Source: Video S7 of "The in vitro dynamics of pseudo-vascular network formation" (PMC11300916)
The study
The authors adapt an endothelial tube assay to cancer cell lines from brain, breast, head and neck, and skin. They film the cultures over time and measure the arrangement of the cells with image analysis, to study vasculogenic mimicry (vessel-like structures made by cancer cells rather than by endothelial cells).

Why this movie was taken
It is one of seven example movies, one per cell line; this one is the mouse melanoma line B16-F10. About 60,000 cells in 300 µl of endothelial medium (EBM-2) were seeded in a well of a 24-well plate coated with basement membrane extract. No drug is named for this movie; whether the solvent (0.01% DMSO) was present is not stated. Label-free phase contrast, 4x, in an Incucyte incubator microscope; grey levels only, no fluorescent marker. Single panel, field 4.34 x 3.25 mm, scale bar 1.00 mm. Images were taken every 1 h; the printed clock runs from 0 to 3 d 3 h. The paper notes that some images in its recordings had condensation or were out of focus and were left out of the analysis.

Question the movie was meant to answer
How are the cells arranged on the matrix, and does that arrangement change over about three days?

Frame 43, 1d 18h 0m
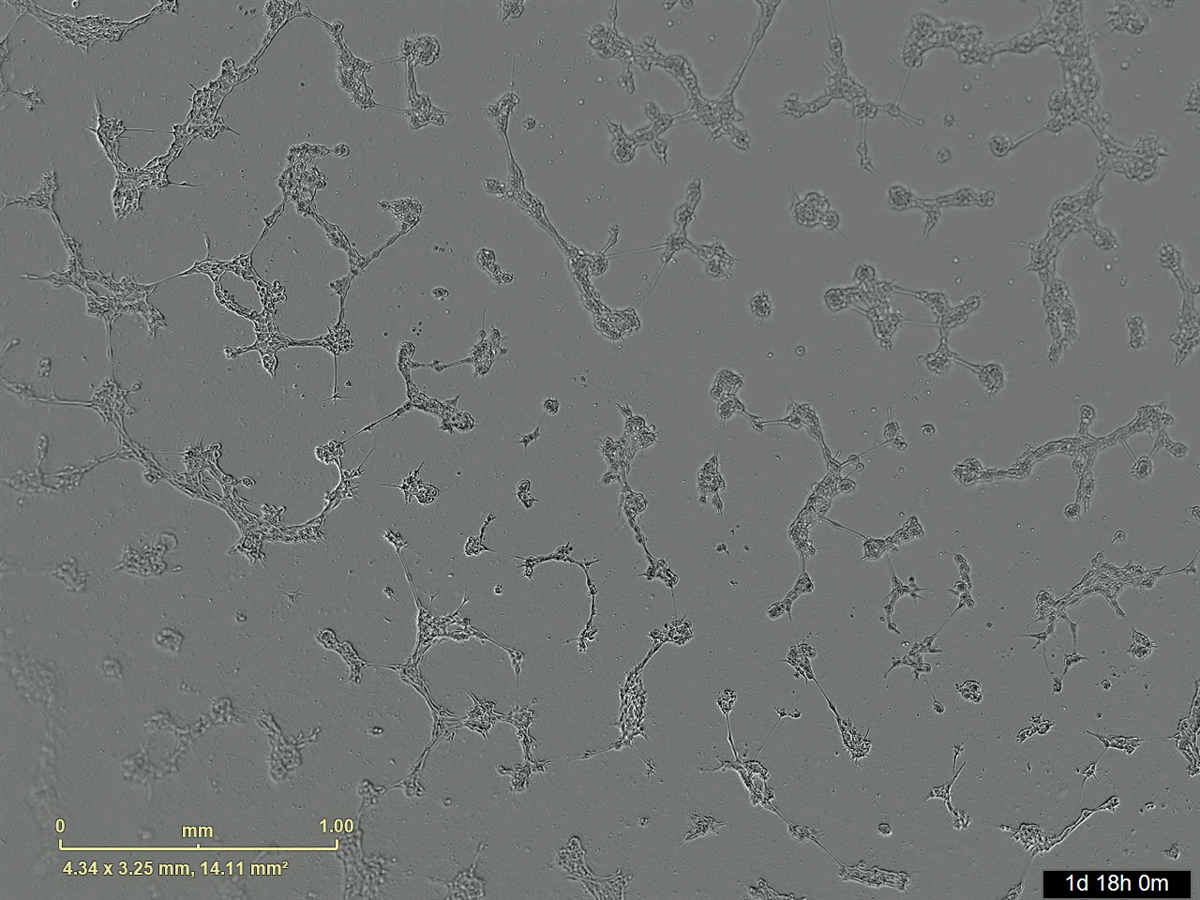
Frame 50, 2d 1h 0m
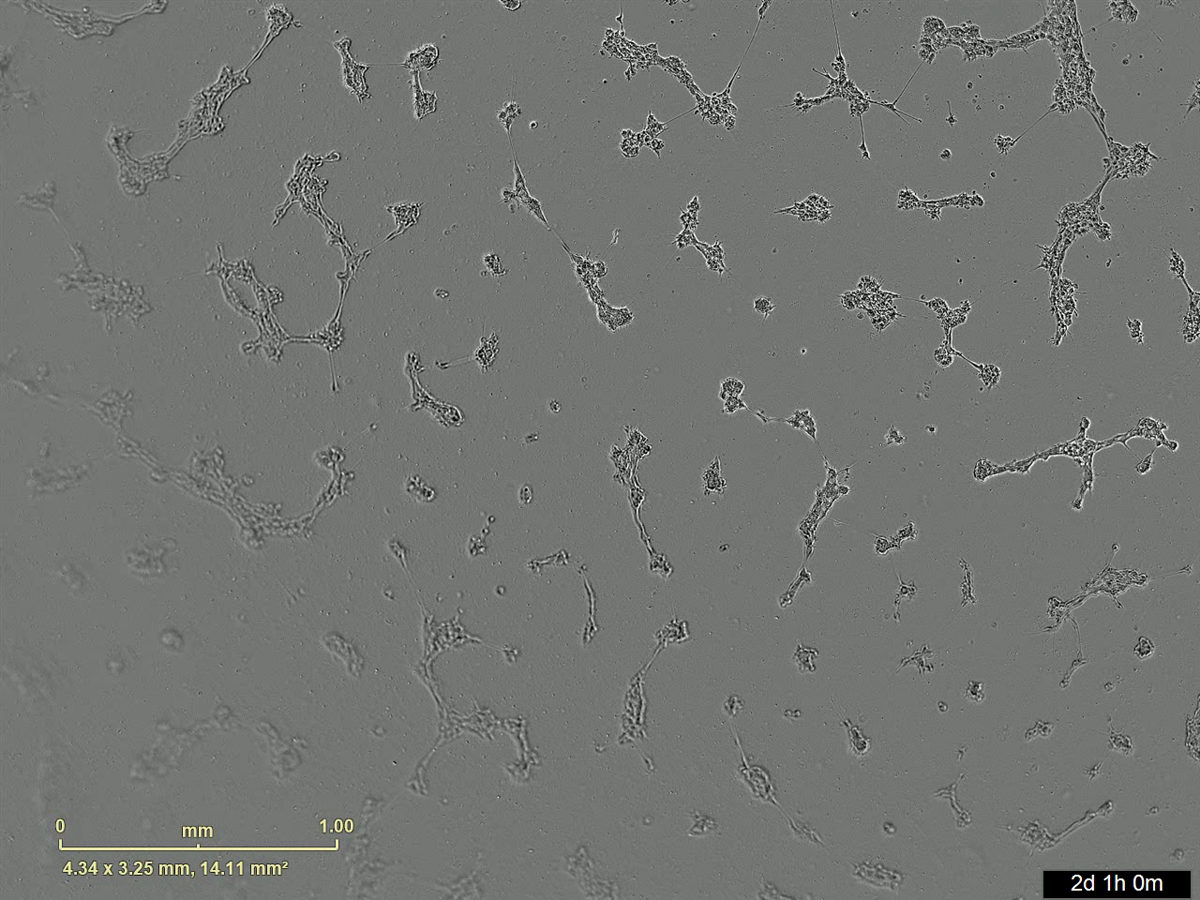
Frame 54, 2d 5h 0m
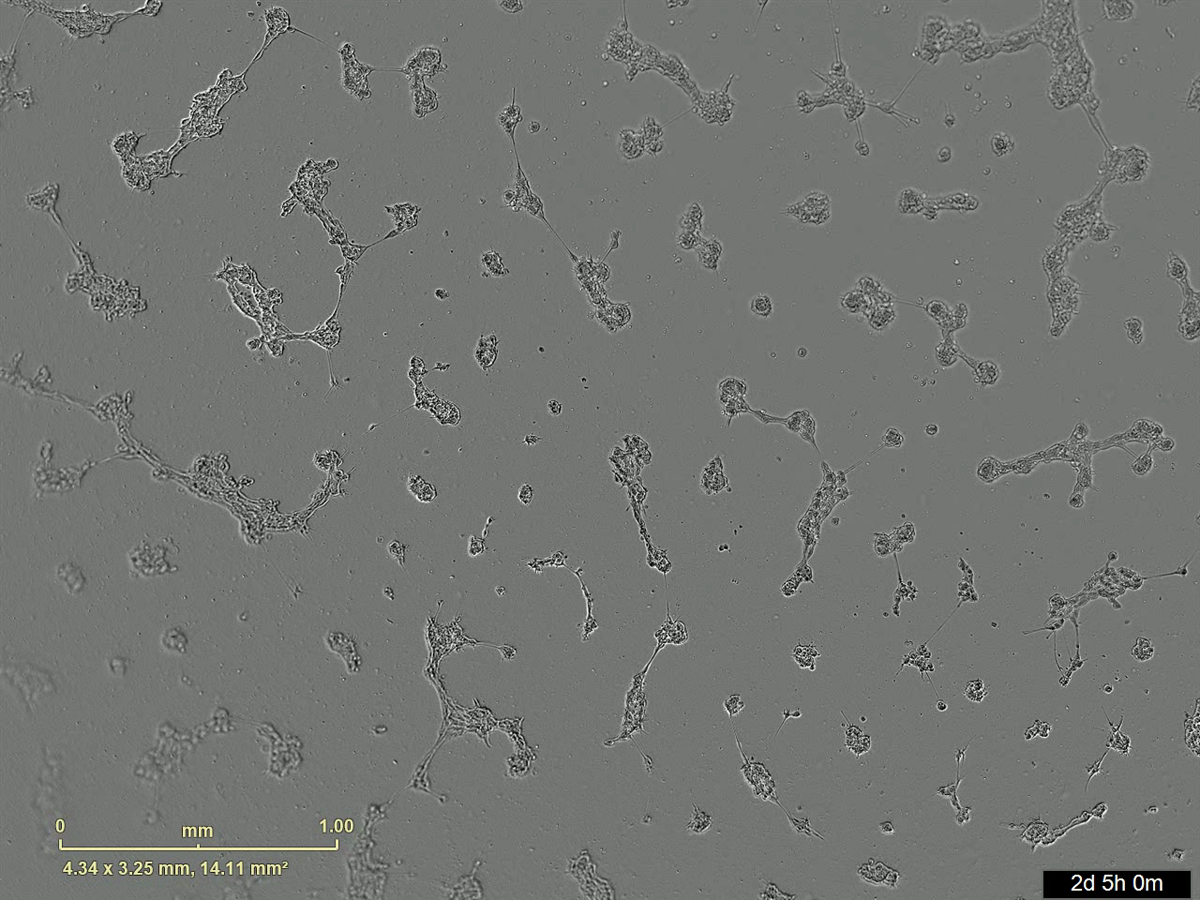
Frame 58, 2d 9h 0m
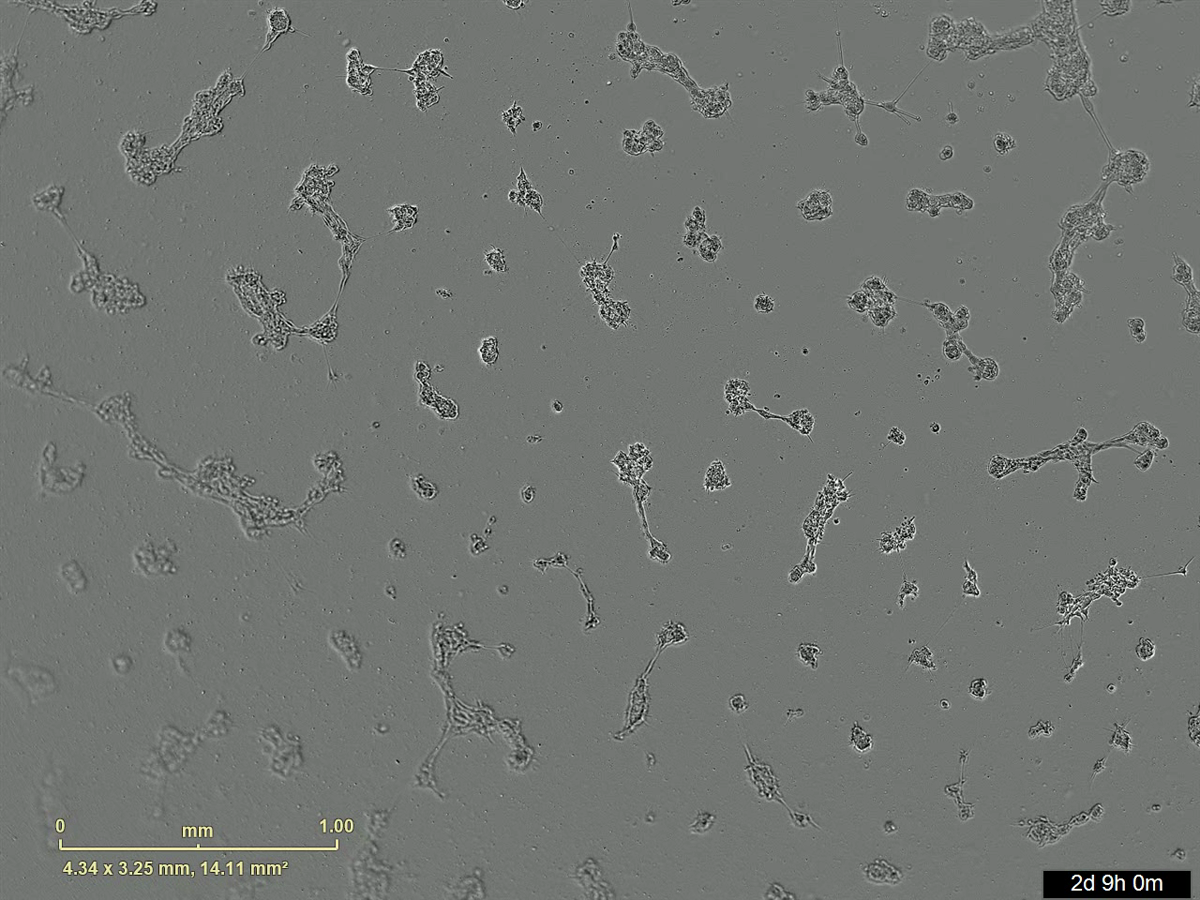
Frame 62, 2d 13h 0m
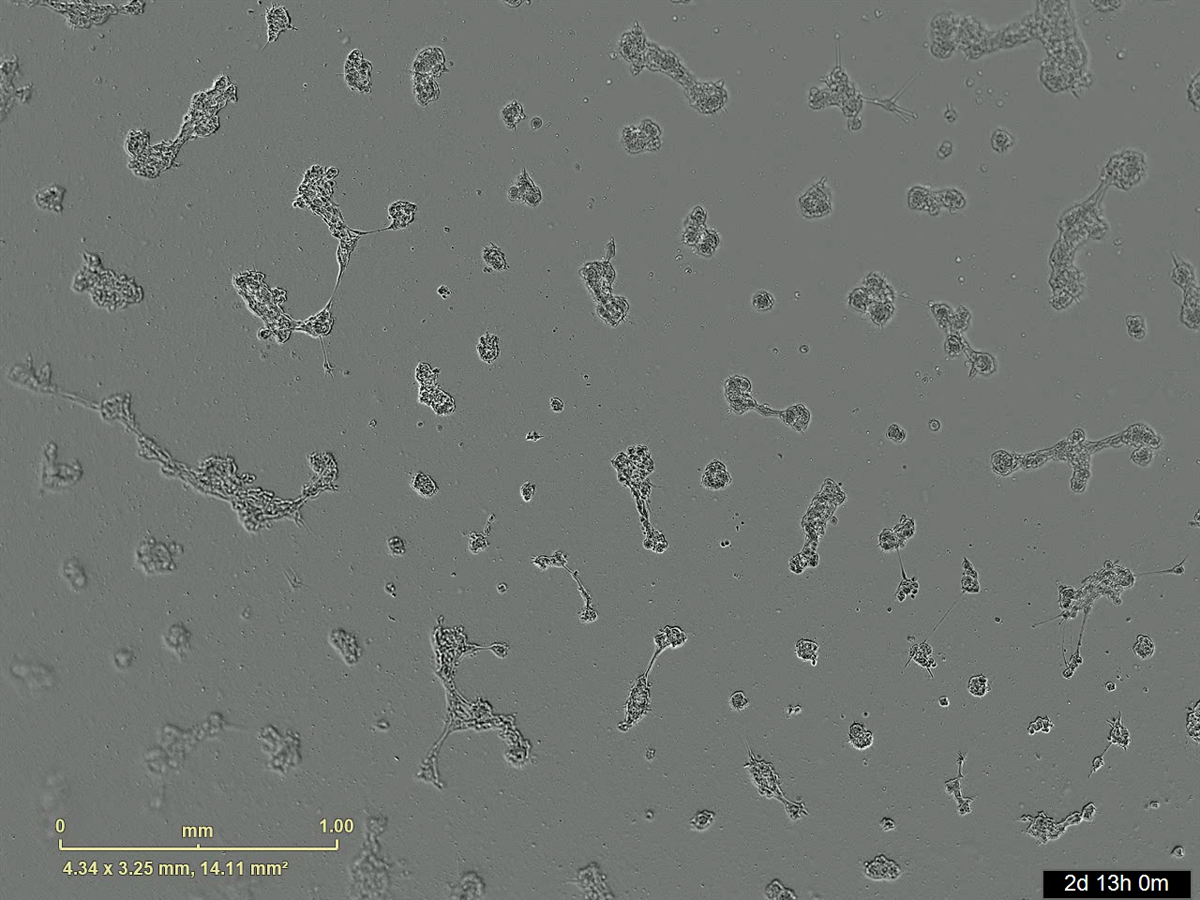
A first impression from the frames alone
The surviving bridge shortens faster after its outer neighbour link parts. Two clusters joined by one link draw together unevenly in time. By eye on the contact sheets their centres are about 270-280 µm apart from 42 to 53 h, so the pair hardly closes. They then close to about 235 µm at 60 h, 180 µm at 66 h and 140 µm at 70 h, and the rate slows near contact. The neck tying the right-hand cluster to the long cord thins to two facing points at 49-53 h and is clearly parted by 57 h, shortly before the fast phase. Both clusters move inward. A simple reading is a tug of war: the outer cord held the pair apart, and its loss let the bridge contract. The notes record the shortening but neither the change of rate nor its order relative to the break. This is one case, so the timing could be coincidence, or grip may have weakened everywhere at that time.

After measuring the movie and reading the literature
One cell cluster reverses as its tether parts
In one melanoma culture on soft matrix, one cell cluster held between two links drifted towards one side until about the time that link parted (53-54 h), then turned and was slowly drawn along the other link into its neighbour; why it turned is untested.

The tests that would establish cause cannot be run here: no link was cut, no force or myosin activity was measured, and no second melanoma movie is supplied. The repeat test that could be run was mostly negative: closing changed at the time of visible link loss in 1 of 3 tracked losses.

What is seen is nevertheless clear. By 40 h the network has broken into cords and clusters. One cluster sits between a bridge to a left-hand cluster and a thin neck to a long cord. Hourly tracking gives a spacing of 287 µm at 40 h, 262 at 53, 229 at 60, 172 at 66 and 98 at 75 h. The neck is last visible at 53 h and gone at 54 h. With focus corrected, the first change of rate is at 53.5 h (52.5-54.5), from -1.5 to -6.2 µm/h. A second rise comes at 59-60 h, then slowing near contact.

Direction adds something the reader did not have. After drift correction the right cluster moved towards the cord at 2.3 µm/h, turned at 52.5 h (52-53) and moved away at a similar rate. The left cluster did not turn. The cord beyond the same neck also shortened about twice as fast, though it is the same event. Pair M, whose outer thread survived, did not speed up; isolated dumbbell J rose only slightly, by a different length measure. A cluster pulled from both sides that loses one pull fits this; the pull itself is inferred.

Much counts against a wider claim. Pair B sped up at 51.5 h, while its thread to C was visible until about 55 h; C changed at 45 h; pair I changed near 51 h with unknown link timing. After the B-C thread went, the facing ends did separate faster, but the spacing changes were not timed to it. In U87MG both sides of a broken bridge were already accelerating. In the main pair the turn slightly precedes visible parting, so the bridge may have pulled the neck apart, and the fastest closing comes 7-14 h later, without recoil. A well-wide change near 51-53 h remains possible.

The paper analyses this line at 17-29 h with whole-image measures; Figs 2, 5 and 7 and the supplement text do not report the event. The nearest paper opened describes contractile creep on Matrigel in which narrow clusters break and retract (PMC6834294). What is left as new is one timed turn in one cluster. Laser cutting of outer necks against uncut tethered pairs would test it.

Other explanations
1. Well-wide loosening of grip or rise in contractility near 51-53 h (about 30%). For: A, B and D kink at 51.5-53.5 h, I is compatible, J rises slightly. Against: M does not follow, C kinks at 45 h, A and D share a neck; does not by itself predict one cluster turning round.
2. Self-accelerating coalescence as the bridge shortens and thickens (about 60% as a contributor, mainly the second rise at 59-60 h). For: no link break was identified at 59-60 h and the bridge visibly thickens. Against: does not explain the turn.
3. Reverse order: the bridge began to win and pulled the neck apart (about 25%). For: the turn falls 0.5-1.5 h before visible parting. Against: hourly sampling and focus-dependent neck visibility cannot order the two.
4. Focus, drift or tracking artefact (under 5%): survives focus and drift correction.
5. Cell migration along the bridge rather than strand contraction (about 10%): not separable at 4x.
These overlap and do not sum to 100%.

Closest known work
PMC6834294 (opened, passages), Matrigel patterning reflects multicellular contractility: A431 carcinoma patterning is described as contractility-driven elastoplastic creep in which 'long and narrow clusters eventually break and retract, letting the adjacent holes merge'; the model has links under tension, necking and link removal. Same: necking, break and retraction over hours on basement-membrane gel. Left as new: one tracked cluster in B16-F10 turning round near loss of one link, with before/after rates for the surviving bridge (n = 1); no such measurement was in the passages read, but the whole paper was not read.
PMC7387529 (abstract opening only, not opened), spheroid fusion: relevant to late coalescence, no tether loss.
PMC11300916 (source, opened): dissolution and an aggregation period only.

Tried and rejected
Opening-based segmentation of the two bulbs failed because seeds jumped to other objects; replaced by mean-shift tracking checked on overlays. Pair J's mean-shift acceleration (-10.1 to -15.3 µm/h) came from tracked points merging; end-to-end length gave -7.4 to -9.5, so J is a softer control than M. Late tracks of D, I, J, M and U merge or slide and were not used for late rates; K and U not used. An end-to-end check on other objects crashed and gave no result. Motion relative to a single neighbour was contaminated by that neighbour, so drift was taken from 32 clusters. U87MG as a repeat was rejected because acceleration preceded the break. Whole-field area fell overall with focus-related scatter and showed no obvious step at 52-55 h; it is too coarse to exclude a well-wide change.

